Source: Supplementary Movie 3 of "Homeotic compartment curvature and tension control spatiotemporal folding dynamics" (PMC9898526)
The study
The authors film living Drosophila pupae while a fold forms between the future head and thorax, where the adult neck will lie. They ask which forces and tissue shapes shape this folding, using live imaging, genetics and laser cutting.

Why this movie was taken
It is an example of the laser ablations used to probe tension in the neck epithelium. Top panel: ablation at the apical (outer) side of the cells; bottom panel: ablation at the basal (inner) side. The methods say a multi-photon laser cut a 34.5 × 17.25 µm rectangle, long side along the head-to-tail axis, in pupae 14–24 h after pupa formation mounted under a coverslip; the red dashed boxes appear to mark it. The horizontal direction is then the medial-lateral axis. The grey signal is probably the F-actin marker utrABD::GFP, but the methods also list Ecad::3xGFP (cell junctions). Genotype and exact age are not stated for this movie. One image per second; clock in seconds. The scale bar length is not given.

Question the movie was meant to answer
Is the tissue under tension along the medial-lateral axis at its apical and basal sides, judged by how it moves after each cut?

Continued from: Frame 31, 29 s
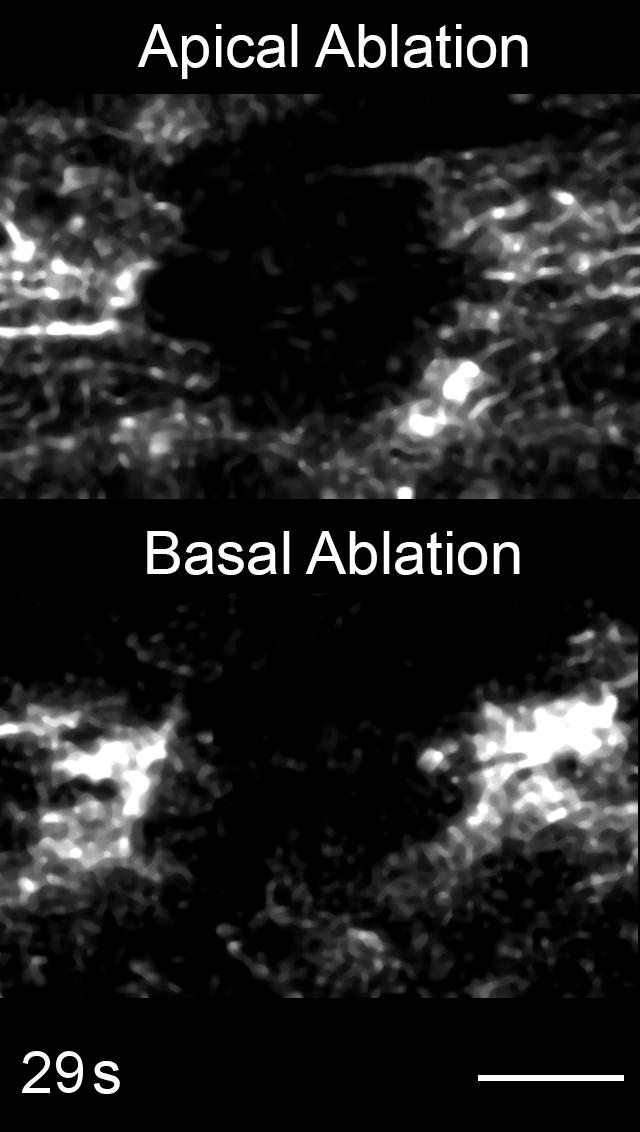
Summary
The neck epithelium is a single cell layer whose apical strands and basal mesh, probably rich in F-actin, run along the medial-lateral axis. At 0 s both are continuous. By 1 s, severed tissue has sprung away from each cut on both sides, by about 4 µm next to the basal faces and 2-4 µm apically, so the tissue was holding stored tension that drag and surviving attachments then resisted.

By 3 s, the basal stumps have withdrawn as compact, aligned sheets, and a severed apical strand has pulled back with a slack, bent tail. Basal recoil slows steadily: the gap widens by about 1.4 µm/s between 3 and 6 s, about 1 µm/s by 10 s, under 0.5 µm/s after 14 s, and hardly at all from 22 s. The apical side keeps pace until about 10 s and then slows less: its landmarks still separate at about 0.3 µm/s from 22 s to the end, so only the basal side comes to rest. At 29 s the basal gap is about 2.3 times the width of the cut, and the apical gap about 2.5 times where the strands ran. The apical wound is narrower toward its head-tail ends, as expected of any cut held at its ends, so its shape alone does not show that the strands carried more tension. No repair ring or inward movement appears, so this is mainly passive mechanical relaxation.

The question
Yes: the tissue is under medial-lateral tension at both its apical and basal sides. The clearest evidence is at 1-3 s, when landmarks outside the cuts move apart in opposite directions, ruling out bleaching or simple drift. The slowing at both levels, through 10 and 22 s, fits release of tension against drag.

The movie answers whether tension exists clearly for these two cuts, but only partly beyond that. It cannot rank apical against basal tension, because drag and stiffness may differ and each level has one example. A cut at one level might also damage the other. It shows neither the source of tension nor its role in folding.

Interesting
1. The apical side relaxes for longer. After the first second, landmark separation follows a time constant of about 15 s apically and about 9 s basally, and apical movement continues at 29 s. In pupal wing epithelium, most displacement after a cut likewise follows a slow timescale of about 20 s (PMC10843330). Apical cells may yield more slowly or meet more drag. Confident of the difference in these two cuts, unsure of its cause; repeated cuts at matched ages, followed for minutes, with and without myosin inhibition or loosening of apical matrix, would test it.

2. The basal stumps become shorter and brighter by 1-3 s and stay compact. Features near the faces move farther than those behind them, so passive shortening probably packs actin-rich material together, though active contraction or tissue moving into focus could contribute. Moderately sure of passive packing; comparing a membrane marker, actin and myosin in fast z-stacks would separate these.

3. A basal spur leans with a lagging tip at 10 s, then shortens by 22 s, while a knob trails the opposite stump until the end. They may be tethers to basement membrane or neighbouring tissue that resist recoil. Low confidence, since focus changes could mimic release; labelling collagen IV and integrin, then cutting the tethers or digesting matrix, would test it.

